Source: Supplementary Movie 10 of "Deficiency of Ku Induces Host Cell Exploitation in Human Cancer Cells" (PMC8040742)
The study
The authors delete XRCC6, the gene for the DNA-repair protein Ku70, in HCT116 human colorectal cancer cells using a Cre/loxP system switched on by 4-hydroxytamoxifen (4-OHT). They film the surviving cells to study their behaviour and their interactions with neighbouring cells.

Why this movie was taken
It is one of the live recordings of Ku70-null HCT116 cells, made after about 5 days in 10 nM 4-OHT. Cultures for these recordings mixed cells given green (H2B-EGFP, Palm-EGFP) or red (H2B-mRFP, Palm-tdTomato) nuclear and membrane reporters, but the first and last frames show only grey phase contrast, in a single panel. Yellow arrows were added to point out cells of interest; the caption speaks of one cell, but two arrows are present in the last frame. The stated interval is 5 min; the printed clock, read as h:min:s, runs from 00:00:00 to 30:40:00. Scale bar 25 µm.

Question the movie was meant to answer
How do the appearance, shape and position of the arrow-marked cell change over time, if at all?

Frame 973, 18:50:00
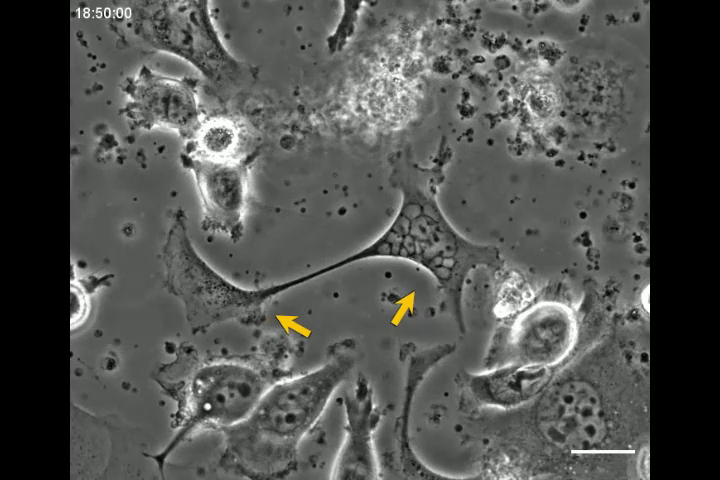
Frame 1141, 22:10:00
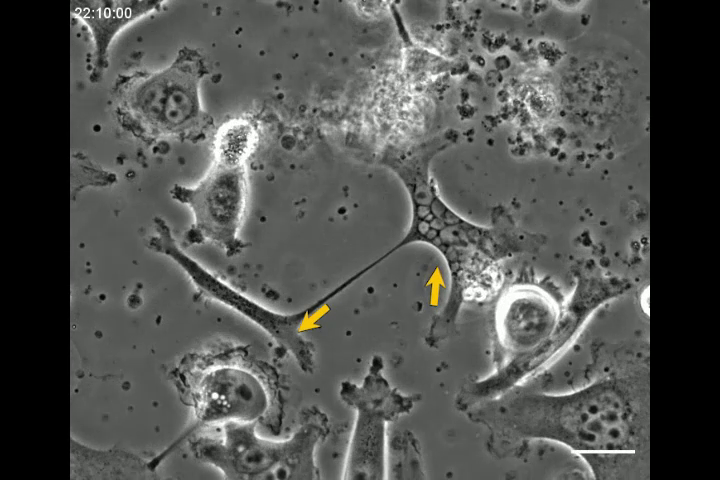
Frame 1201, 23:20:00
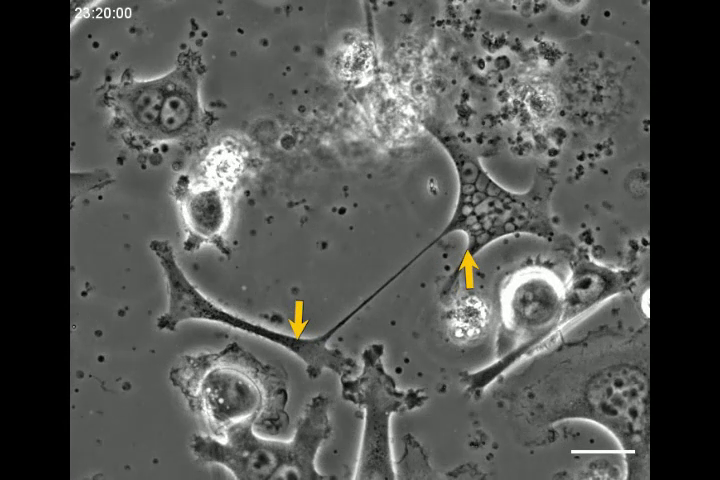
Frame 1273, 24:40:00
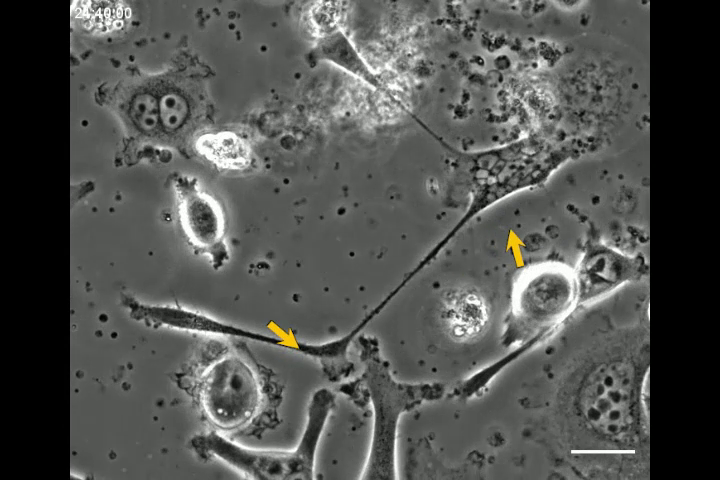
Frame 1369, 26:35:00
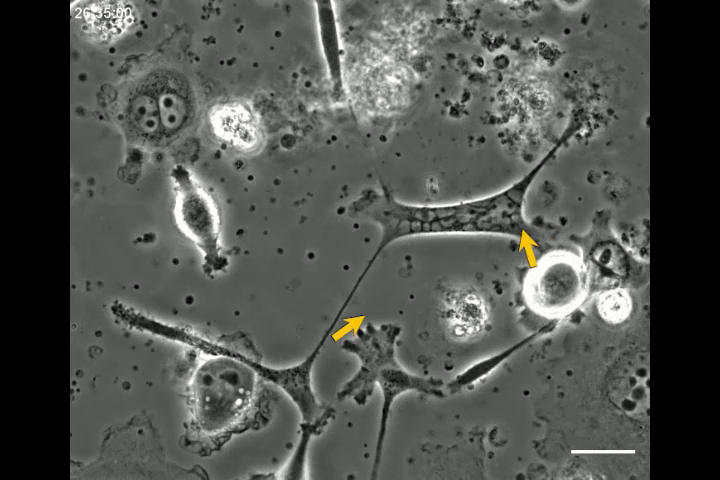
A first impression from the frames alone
A territory with no visible nucleus stays motile for about 12 hours at the end of a thin bridge. Seen: from about 18:25 the rear fans out, becomes a two-ended spindle, grows new feet, touches and leaves neighbours, and spreads and retracts again to 30:40, with no nuclear outline or large compartment visible. Established: two-dimensional crawling in other cells survives removal of the nucleus [PMC7500557]. Inference: local actin and adhesion machinery, perhaps topped up through the bridge, sustains it. What deserves a second look is the duration and the repeated repolarization, independent of the compartment-bearing body.

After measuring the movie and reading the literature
Nucleus-free cell arm stays active for half a day
In one filmed cancer cell, an end joined to the rest only by a strand about one micrometre wide kept changing shape, growing feet and touching neighbours for about 12 hours with no nucleus visible in it, most simply as a long protrusion of one intact cell; whether it acts on its own was not tested.

A Ku70-null HCT116 cell full of pale compartments spreads, then draws its body to the right and leaves part of itself behind. Does that part lack a nucleus, stay active, and act alone? The last cannot be tested here: the bridge is never cut, nothing is labelled, and my pixel-activity measure failed its own blank control. What follows rests on one cell.

The rear is a lamella of the same cell before the compartments move away, so it is not a neighbour caught on a strand. Enlarged from 18.4 h to the end, it contains only fine granules, while nuclei with large nucleoli are obvious beside it. Hand-traced area peaks at 1066 um2 at 18.5 h, falls to about 400, and partly recovers to 598 at 29.5 h; the fan becomes a spindle with feet at both ends. Neighbours are touched, and a contact that looks continuous at 25.4-26.5 h is lost by 27.5 h. Drift is too small to explain the changes of shape.

Some evidence points the other way. Area halves while length grows, as pulling would produce. The strand, 1.0-1.6 um wide at 9 of 10 times, thickens by eye around 24.5-25.4 h, and a neighbour's ruffles overlie the arm late on. After about 26 h the left arrow marks a new node of the body, not this rear.

Movie 5 offers one labelled comparison. A giant cell's arm forks and spreads a lamella; 12 of 12 arm points at 11-22 h show no H2B signal above background while nuclei are bright. The points do not cover the arm, and the authors describe uncharacterised bodies resembling micronuclei there. So 1 of 4 other HCT116 movies shows a similar arm; the other three were sampled coarsely. No control movie exists to ask whether Ku loss matters.

The authors already describe Movie 10 as a cell with fragmented nuclei that extends long, dynamic protrusions. What is added is the missing nucleus at the far end and the duration. Movement without a nucleus is established: cited for mammalian cytoplasts and measured in 200 enucleated amoebae. A tethered arm is a milder case.

I conclude that the description is accurate, that local motility is the likely but inferred cause, with traction contributing, and that independence is undemonstrated. Bridge ablation with H2B and cytosolic labels would decide. Interest is modest.

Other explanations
1. Hidden chromatin in the rear. Against: no outline at 3x zoom over 12 h beside clear nuclei; 12 of 12 H2B-negative points in the one Movie 5 arm, which is another cell. For: no DNA channel in Movie 10; a small micronucleus could pass as a granule. Full nucleus about 5%; small chromatin piece about 15%.
2. A different cell attached to the strand. Against: continuity of the territory over frames 700-880. About 3%. Partial fusion with the lower neighbour at about 25.4-26.5 h looks possible in projection but the two part by 1417; about 10%.
3. Passive stretching only. For: area loss and lengthening, and the activity test cannot rule it out. Against: feet at new places, re-spreading of the fan at 18.5 h and of the lower-right foot at 28.5-29.5 h. As sole cause about 10%; as a contributor likely.
4. Autonomous behaviour independent of the body. Untestable with the bridge intact; about 10%.

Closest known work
NEAREST OPENED: PMC8040742, the source paper: same cell, same long active protrusions. Left as new: only the description that the far part has no visible nucleus and stays active about 12 h across a strand about 1 um wide, in 1 cell.
PMC7500557 (opened): REF52 and HT1080 cytoplasts reattach and spread in 3-5 h; cites earlier work that polarization and 1D/2D migration do not need the nucleus. Differs: detached cytoplasts, mechanics measured; it cites rather than demonstrates migration.
PMC12341899 (opened): 200 enucleated Amoeba proteus keep migrating, survival up to 2 weeks quoted, 2D migration of fibroblast/endothelial cytoplasts cited. Differs: no bridge, other organism.
Abstract only: PMC6841717 (enucleated amoeba trajectories), PMC4552846 (blebbing anucleate fragments), PMC6211653 (large megakaryocyte protrusions), PMC10338627 (motile polyaneuploid cancer cells).
From memory, unverified: enucleated fibroblast migration and severed neutrophil tethers; the ids tried were not in the open collection.

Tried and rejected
Frame-difference activity at the tip against blank patches: failed, debris and cells made blank patches similarly active. Debris registration at frame 1579 (10.5 px): rejected as a false match. Final bridge width: rejected for scatter. Left arrow as the rear's position: rejected after about frame 1354. Separate-cell origin: rejected. Exact tethered-arm precedent in cancer cells: none found, but searches cover titles and abstracts only. Not done: bridge transport, correlation of rear and body movement, tracing repeatability, whole-arm H2B segmentation in Movie 5.

